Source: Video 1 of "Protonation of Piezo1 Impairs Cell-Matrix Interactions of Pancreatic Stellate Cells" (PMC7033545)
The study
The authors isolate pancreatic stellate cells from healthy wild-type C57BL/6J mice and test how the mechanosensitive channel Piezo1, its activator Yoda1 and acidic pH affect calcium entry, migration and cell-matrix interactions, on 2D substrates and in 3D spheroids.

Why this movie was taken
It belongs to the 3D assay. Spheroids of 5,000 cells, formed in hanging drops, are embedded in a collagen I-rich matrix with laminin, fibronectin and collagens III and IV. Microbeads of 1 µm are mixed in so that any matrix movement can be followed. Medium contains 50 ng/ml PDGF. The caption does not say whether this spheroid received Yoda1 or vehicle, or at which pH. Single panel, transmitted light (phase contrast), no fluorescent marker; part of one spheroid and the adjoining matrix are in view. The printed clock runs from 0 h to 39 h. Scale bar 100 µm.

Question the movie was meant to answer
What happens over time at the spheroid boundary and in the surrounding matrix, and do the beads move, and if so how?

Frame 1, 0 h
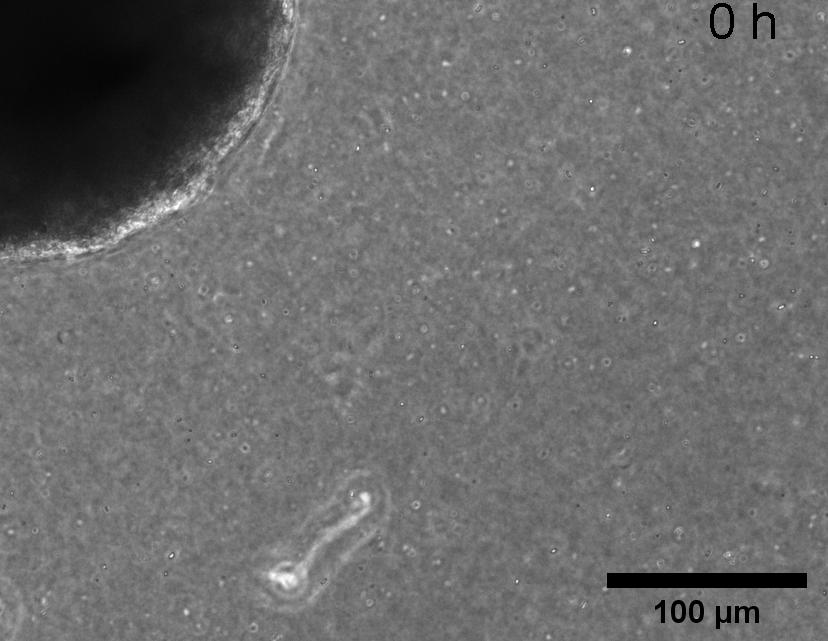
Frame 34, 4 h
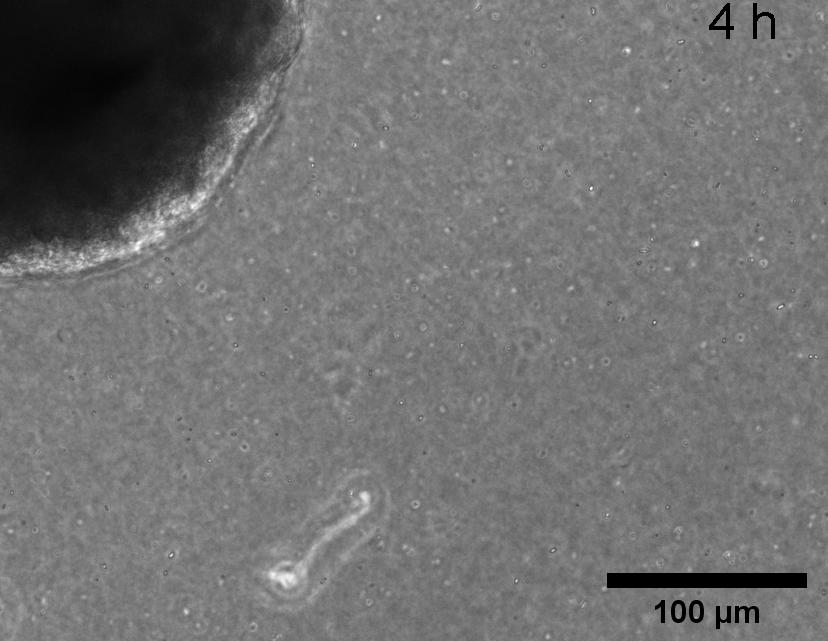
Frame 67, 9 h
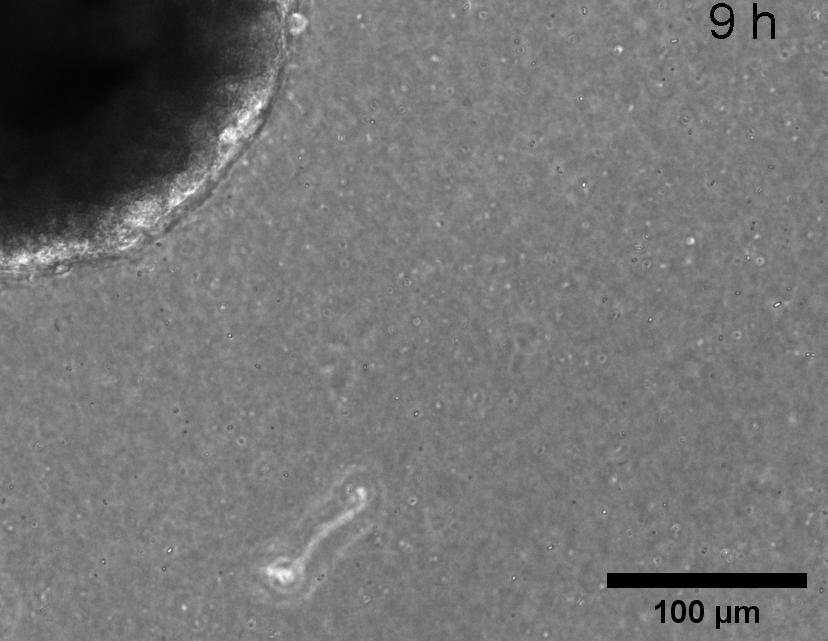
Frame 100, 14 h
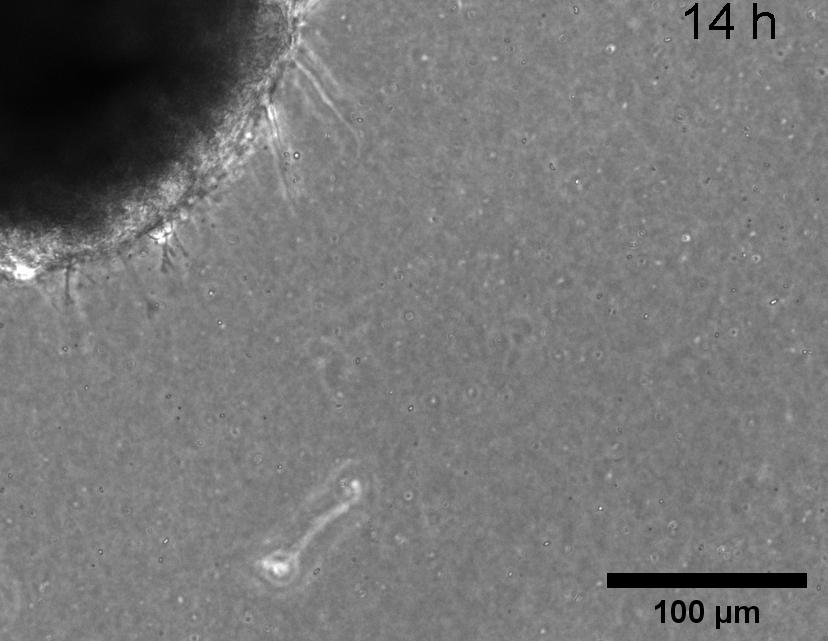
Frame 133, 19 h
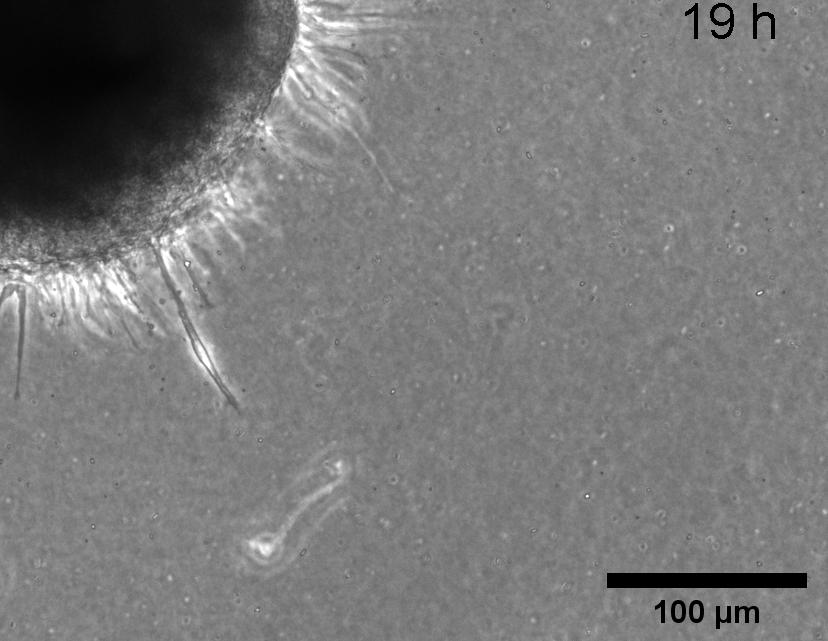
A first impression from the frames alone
The closed aggregate pulls the gel in for about eight hours before any long process is visible. Beads creep toward the spheroid from about 3 h and by 9 h the margin has retreated slightly, yet the margin stays closed until about 11 h. Long invading processes therefore cannot have started the contraction. Established knowledge: activated stellate cells contract collagen through integrins and actomyosin. Inference: surface cells may pre-tension and align the matrix, or load mechanosensitive channels, before a switch to invasion. The order is visible; a causal link is not. Similar ordering has been reported for other fibroblast spheroids, so the novelty is moderate.

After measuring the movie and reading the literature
Stellate-cell ball pulls gel before growing arms
In one movie of one ball of pancreatic stellate cells, the collagen gel is nudged outward very slightly, then pulled inward from about 2 to 3 hours, some 8 to 9 hours before the first long cell process is visible in the filmed plane.

What cannot be tested comes first. There is one movie of one spheroid, filmed in one plane and about one quadrant, with no inhibitor, no dead-spheroid control and no other movie. Cause and mechanism are therefore inference.

The order the reader described is there. I tracked gel texture. From frame 21 to 31 (3.0-4.5 h) 263 of 263 windows move inward, as do 263 of 263 to frame 61 and 261 of 261 to frame 76. Before that, at frame 16, 246 of 263 sit slightly outward, by about 0.5 um near the margin. All five angular sectors reverse between frames 16 and 21. By 11.2 h the near gel has come in 7.8 um. The motion points at the spheroid and fades with distance; a radial law explains 96% of it in frames 26-51 with about 0.1 px of drift. The printed scale bar is a clean zero in y only.

The first tuft and long process appear at frames 76-82, so visible long processes lag by 8-9 h. Gel speed stays near 1 um/h from 5 to 13 h and then rises to 2-3 um/h, with few near windows left.

Several measurements limit the claim. The outer edge advances in one sector, and only the dark core clearly shrinks. Mobile bright spots, some ringed, reach 30 um beyond the margin from 4-5.4 h, and the streak measure creeps up from frame 59. 'No long in-plane process started the pull' is seen; 'no protrusion did' is not. A change in distance decay that I first linked to outgrowth begins before any long process and rebounds, so I withdraw it.

Surface-cell traction is the best explanation; short or hidden protrusions may be part of it, and compaction or surface tension could contribute. Triggering of invasion or Piezo1 loading is untested.

The source paper reports and plots the pull as a 12 h mean but, in the passages and figures opened, not its timing. Its 9.5-11 um/h far exceeds the 1.7 um/h maximum 12 h net speed I could track; I do not know why.

The nearest paper opened, on CT26 spheroids, has the same order, timing and reasoning. In six searches I found no such sequence for stellate-cell spheroids. This is a new case of a known kind.

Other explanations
1. Short, fine or out-of-plane protrusions start the pull. For: mobile ringed spots up to about 30 um out from 4-5.4 h; fibroblasts contract gel by extending and retracting protrusions without migrating (PMC2764386). Against: reversal at frames 16-21 precedes the clearest spots; pull rates are similar in all 5 sectors while the early spots lie mostly between 12 and 60 deg. That sector test is weak because elastic gel spreads a local pull and some counted spots are gel beads. Likelihood 0.4; overlaps with the best explanation.

2. Compaction or surface tension of the aggregate with gel attached. For: core shrinks about 6.5 um; known in glioma spheroids (PMC11069407). Against: the outer edge advances first in one sector. Likelihood 0.2 as main cause.

3. Stage drift, focus drift or gel settling. Against: convergent decaying field, fitted drift about 0.1 px for frames 26-51. For: far contrast falls from 8.8 to 7.05 by frame 101, so focus or gel changes slowly. Below 0.05 for the inward motion; about 0.3 for part of the 0.5 um outward phase.

4. The isolated cell below the spheroid pulls. Against: vectors point to the spheroid. Below 0.03.

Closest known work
NEAREST: PMC4896628 (opened; CT26 cancer spheroids in collagen I). Collagen flow toward the spheroid at 3 h; first cells leave at 9-12 h; 'invasion is not required for the contraction', attributed to surface cells; second phase at 12-30 h; gel near the surface pushed outward; cutting experiments suggest tension promotes invasion. Same: order, timing, reasoning, two phases. Different: cancer cells; push and pull there at once. Left as new: the order in one stellate-cell spheroid, and a brief outward phase before it.

PMC11069407 (opened; glioma): far gel contracts before migration; surface tension. PMC7192581 (opened; glioblastoma and breast): contraction fields over 3-12 h with 1 um beads. PMC2764386 (opened): single fibroblasts contract gel by protrusions without migrating. PMC4920190 (opened): dispersed stellate cells contract gel, 24 h intervals, no spheroid. PMC10585335 (opened): stromal effects on tumour-spheroid traction.

Search only: PMC5023948, PMC7892880, PMC13768457, PMC7854660.

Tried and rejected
Exponent switch at process onset: rejected by fixed-centre bootstrap with three centres. Scale bar as full zero control: rejected, valid in y only. Uniform drift as cause: rejected. Local-variance outer-edge radius: unstable in early frames (374 and 381 px at frames 3-8), not used. Streak ratio at 330-360 px rises from frame 39 with only a small, brief rise in radial amplitude (9.4 to 10.2, then back to 8.7), so not counted as early processes, though not excluded. Early spot counts in a check (frames 16-31) are partly moving gel beads. The radial fit of the outward phase puts its centre about 180-190 px below the circle centre and explains 82-84%, so that phase is local to the lower margin rather than a clean radial expansion. First tracking run failed and was repeated.

